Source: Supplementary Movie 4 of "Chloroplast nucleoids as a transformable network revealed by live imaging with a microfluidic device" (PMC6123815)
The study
The authors trap living cells of the green alga Chlamydomonas reinhardtii in narrow gaps (3.5–4.5 µm) of a chamber fed with fresh medium, and film chloroplast nucleoids (DNA–protein bodies) for many hours by confocal microscopy. Wild-type cells are compared with the moc mutant, defective in MOC1, a chloroplast Holliday junction resolvase. In G1, a wild-type chloroplast has 5–10 nucleoids; a moc chloroplast has a single aggregated one.

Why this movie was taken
It follows nucleoids in the moc mutant after division. Cell and chloroplast had already divided when recording began; the start was arbitrarily set to 0:00. Single panel, merged channels: yellow is HU:YFP, a YFP-tagged nucleoid protein; red is chlorophyll autofluorescence, marking the chloroplasts. Playback is about 2,400 times real speed. No clock or scale bar is visible in the frames supplied; the frame interval is not stated, and about half the frames are repeats.

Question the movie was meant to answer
How does the HU:YFP signal in each daughter chloroplast behave over the hours after division?

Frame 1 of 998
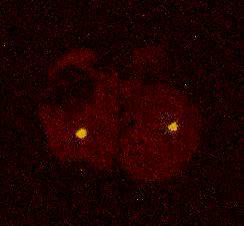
Two sister Chlamydomonas cells lie pressed together after division, each with its own chloroplast, marked by chlorophyll autofluorescence from the thylakoid membranes. One sister shows a chlorophyll-free hollow partly enclosed by a chloroplast lobe, probably the mouth of the cup where the nucleus and cytosol sit. The second looks more evenly filled, but a faint separate lobe beyond a chlorophyll-poor space suggests a cup seen from another angle.

A Chlamydomonas chloroplast carries many copies of its genome, which proteins such as HU pack into nucleoids, so HU:YFP reports where the packed DNA lies. Copying and recombination can link DNA molecules through four-way Holliday junctions. MOC1 cuts these junctions and is needed to segregate nucleoids [PMC7078210]; without it, the genomes probably stay tied together, which would explain why moc chloroplasts hold one aggregate instead of the wild-type 5–10 nucleoids.

Here each daughter has one main HU:YFP body. The first sister's is solid and about a quarter larger; the second sister's is smaller, with faint speckle on one side. Two bodies do not prove that both were inherited. In a companion movie of this mutant, one daughter takes the whole aggregate and specks then form a nucleoid in the other. The authors describe the same one-sided inheritance here, so the second sister's body is probably a younger nucleoid that formed before recording began.

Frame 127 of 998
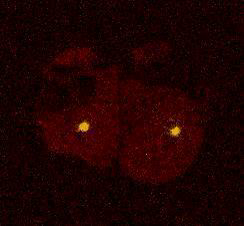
Each daughter chloroplast keeps most of its packed DNA in one HU:YFP body, but neither body is quite alone. Beside the second sister's body a faint HU:YFP haze persists, mainly toward the chloroplast's open side, where it curves round a small chlorophyll-poor spot, possibly a pyrenoid. Because the haze keeps its place relative to the body, it is more than flicker; it could be thinly packed DNA or HU:YFP not yet gathered into the nucleoid.

In the first sister, a very faint speck comes into view a short way from the aggregate, moves to its edge and ends as a slight bump. A minor DNA particle has probably joined it. The sisters' main bodies hardly change size, and the first sister's stays about 30% larger, so their difference is lasting.

The aggregates drift slowly in opposite directions, one toward its cell's hollow and the other away from its chloroplast's open side. Chloroplast margins shift the same way, so the nucleoids are probably carried as the sisters turn or slide against each other; movement within the stroma could add to this.

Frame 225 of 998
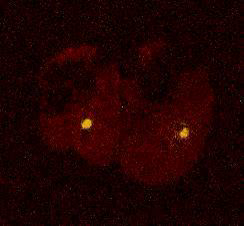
The second sister gathers more HU:YFP around its nucleoid. The surrounding haze strengthens by nearly half and now forms loops round chlorophyll-poor spots beside the core, while the core itself keeps its size. The haze around the first sister's aggregate does not strengthen. HU:YFP is therefore probably appearing locally on dispersed DNA, not simply leaking out of the core, although the core is displayed near maximum brightness and a small loss from it could go unseen.

The second sister's chloroplast also shows its cup shape: the chlorophyll-poor space widens into a hollow, with an arm of chloroplast rising on the side away from its sister, mainly in the later part of the interval. The cell is probably turning or tilting, bringing more of the cup wall into the optical section, though reshaping or growth could contribute. Its nucleoid moves outward, toward the base of this arm, as expected if it is carried with the chloroplast. The first sister's aggregate shifts only slightly toward its hollow.

No discrete second nucleoid comes into focus in either daughter, but one section cannot exclude them.

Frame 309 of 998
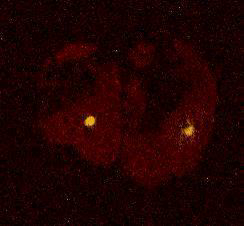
The second sister goes on adding HU:YFP around its nucleoid without an obvious loss from the core. The haze strengthens by about another third, spreads to opposite sides and becomes grainy, with faint patches now also lying well away from the core on the outer side. The core looks more ragged but keeps nearly the same bright area. New or previously dispersed DNA is probably becoming packed enough to hold visible HU:YFP. Loosening of the core remains possible, because its displayed brightness is near its ceiling, and HU:YFP could rise without any DNA being copied.

The first sister's aggregate stays compact and bright, drifting only slightly, so a general loss of focus is unlikely. A local one remains possible because the second sister's view is still changing: its hollow deepens and its outer arm curves farther around it, so the section now shows most of a cup, with a gap beside the separate lobe. This fits continued tilting, perhaps with some chloroplast reshaping. Neither daughter yet has a clear second nucleoid.

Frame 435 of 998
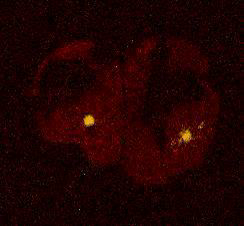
The second sister's scattered HU:YFP condenses into minute particles on two opposite sides of the nucleoid, and the core starts to grow. On the inner side, toward the cup base, a streak thickens against the core, while a separate speck first seen about two core widths away brightens and moves closer. On the outer side a patch builds up in place, roughly parallel to the chloroplast wall, and ends as a small pair of specks. These particles become distinct away from the core and brighten there, so they are probably small nucleoids forming in the stroma instead of pieces pushed out of the aggregate; faint strands linking them cannot be excluded.

The core's bright area rises by about 30% as nearby signal joins it, while the surrounding signal is replenished. The first sister's aggregate remains compact and almost unchanged, which argues against a general change in focus or brightness.

The second sister's separate lobe now merges with the chloroplast wall beside its sister, while its hollow extends toward the cup base and its outer arm thins at one point. Tilting, reshaping or both could explain this.

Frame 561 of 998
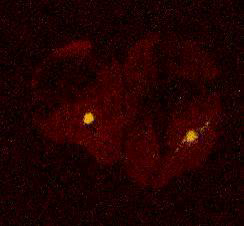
The second sister's nucleoid grows by taking in small particles. The inner speck reaches the core and fuses with it around frame 510, and a weaker one also closes in from the side. The outer patch resolves into two beads: the far one brightens in place while the nearer one starts to move inward. Together they give the look of a thread through the core, but it is a broken line of particles, and the motion traced is toward the core, not outward. Thin DNA links or a shared thylakoid or envelope path could line them up; neither is visible.

The core's bright area increases by about a fifth and, from about frame 500, exceeds that of the first sister's aggregate, which remains compact and unchanged. Such a reversal would be hard to get from loosening alone. It probably reflects more DNA and HU:YFP in the nucleoid, though HU:YFP is not a direct count of DNA.

Late in the interval a very faint speck also recurs beside the first sister's aggregate, well separated from it. It is still too weak to identify.

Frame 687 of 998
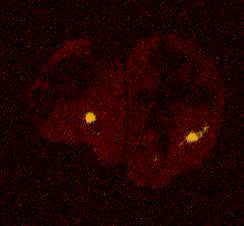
The second sister's nucleoid absorbs the nearer of its two outer beads. That bead brightens, moves steadily inward and joins the core around frame 675, so the outer arm becomes thicker and the core stretches along the same axis. The far bead also brightens and begins to close in. On the inner side a new faint particle appears, lengthens toward the core and brightens. The core's bright area grows by about another 14%. Particles are probably condensing in the stroma and then fusing, with uncut junctions perhaps keeping the joined genomes together.

A separate speck appears near the base of the second sister's cup. It is barely detectable at first, then brightens nearly threefold by about frame 640 and holds its position. It is probably a small DNA cluster forming at a distance from the main nucleoid, although drift into focus would look similar.

The faint speck beside the first sister's aggregate persists at the same distance and brightens, so it is not flicker; the aggregate itself is unchanged. The second sister's outer chloroplast arm now arches over its hollow toward the opposite wall, probably through continued tilting or growth.

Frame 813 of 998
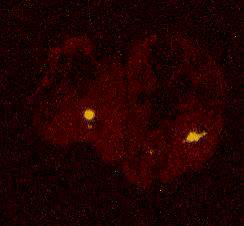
Both daughters are now drawing separate particles toward their main nucleoids. The first sister's speck becomes a clear satellite: two faint specks unite into a short curved streak, which then compacts, roughly doubles in brightness and closes more than a third of its distance to the aggregate. No lasting bridge joins them, so a small nucleoid approaching is more likely than a strand being reeled in, although an unseen DNA link is possible.

In the second sister, the remaining outer bead runs into the core and becomes its stubby arm, while the inner particle shortens against the opposite side. The core becomes a broad spindle and its bright area still rises, by about 7%. The apparent shortening of the thread is therefore probably fusion of its particles; a tilt out of the section could exaggerate it.

The speck near the cup base persists at about the same brightness and shifts toward the hollow, so a minor DNA cluster away from the main nucleoid is now well supported. Neither main body splits.

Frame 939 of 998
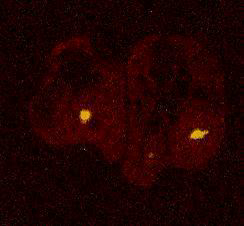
The first sister's satellite fuses with its aggregate. It brightens as it approaches, touches the core at about frame 880, remains briefly as a bump and is nearly absorbed by the end. The aggregate's bright area, almost constant until now, grows by about 11%. This sequence fits a small nucleoid adding its DNA to a larger one; a satellite passing partly behind the core would look similar but would not readily explain the gain.

In the second sister, the last inner particle is taken up and the core grows more compact, leaving one short outer stub. Its bright area rises only slightly, so its growth is slowing as the nearby particles run out. A turn out of the section could also shorten the stub. The nucleoid shifts slightly away from the cup base as the chloroplast margin there retracts and a notch deepens beside the basal lobe, so it is probably carried by turning or reshaping.

The speck in that lobe persists at similar brightness without joining the core, so some packed DNA probably remains outside it.

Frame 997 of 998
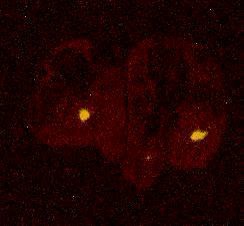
Both daughters end with most of their packed DNA in one compact body. The first sister's aggregate has absorbed its satellite and is nearly round, about a fifth larger in bright area than at the start. The second sister's began smaller but has nearly doubled and is now the larger, a spindle with one blunt point. Both hold nearly steady through this short interval.

Particle formation may not be finished. The basal-lobe speck remains bright and separate, probably as a small nucleoid, and a very faint new speck recurs just beyond the second sister's blunt point. The latter is too weak to identify.

Over the whole movie, neither chloroplast rebuilds the wild-type 5–10 nucleoids or loses its main HU:YFP signal. The second sister's nucleoid grows as minute particles appear nearby and fuse with it, and unresolved junctions may help hold the fused genomes together. The movie cannot show the junctions themselves, or how much of the growth is DNA synthesis, gathering of dispersed DNA, or added HU:YFP.

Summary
In Chlamydomonas, each chloroplast packs many genome copies into nucleoids, reported here by HU:YFP. Without MOC1, uncut junctions probably tie these copies into one aggregate. Seconds of playback equal about 40 minutes each, but without a frame rate I can date events only by frame.

At frame 1, both daughters have one main HU:YFP body, the second sister's smaller. From frame 127 to 309 haze around the second sister's nucleoid strengthens while its core keeps its size. By 435 the haze has condensed into particles on two sides. These move inward and fuse with the core: one by about 510, another by about 675, and the rest by roughly 840. The core's bright area rises from about 80% of its sister's to about 120%, passing it near frame 500. The first sister's aggregate barely grows until a satellite, faint from about 500, fuses with it near 880. Another speck appears near the second sister's cup base from about 550 and stays separate to 997. Turning cells, a single section and cores displayed near maximum brightness limit exact amounts.

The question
Answered for the main pattern. The first sister's HU:YFP stays in one aggregate and gains about a fifth in bright area, mostly when its satellite joins (813–939). The second sister's body grows to nearly twice its starting area as minute particles appear around it and merge (309–939), while a basal speck remains apart. Neither shows the wild-type 5–10 nucleoids. Spreading alone is an unlikely explanation, since the second body ends both compact and larger, and the first sister's steady aggregate argues against general focus or brightness change. The movie cannot separate DNA synthesis from gathering of dispersed DNA or added HU:YFP. Partitioning preceded recording; the authors state that the old aggregate went only to the first sister, and a companion movie shows a nucleoid forming from specks in a sister that received no visible one. Elapsed hours cannot be assigned exactly.

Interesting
1. Growth is much stronger in the sister that began with the smaller nucleoid (compare 1 and 997). Chloroplasts with little packed DNA may copy or gather it faster until a normal amount is restored. Confidence is high for unequal growth in the section and low for the cause. Many sister pairs could be filmed as z-stacks, with labelled DNA synthesis and DNA staining, to test whether initial share predicts later growth.

2. The second sister's particles line up on one axis and approach the core from both ends (435–813), and the core ends elongated the same way. Thylakoids, envelope attachments or invisible DNA links may guide them. Confidence is high for the inward motion, moderate for alignment and low for the guide. Super-resolution imaging with thylakoid and envelope markers, or correlative electron tomography, could test this.

3. The basal speck brightens to a steady level but does not fuse (from about 550 to 997), while the second sister's notch and hollow increasingly set its lobe apart. Distance or the chloroplast's folds may keep particles from meeting; early division with very unequal DNA is another possibility. Confidence is moderate for lasting separation and low for either cause. Three-dimensional imaging with FtsZ and plasma-membrane markers, plus longer filming, would distinguish them.

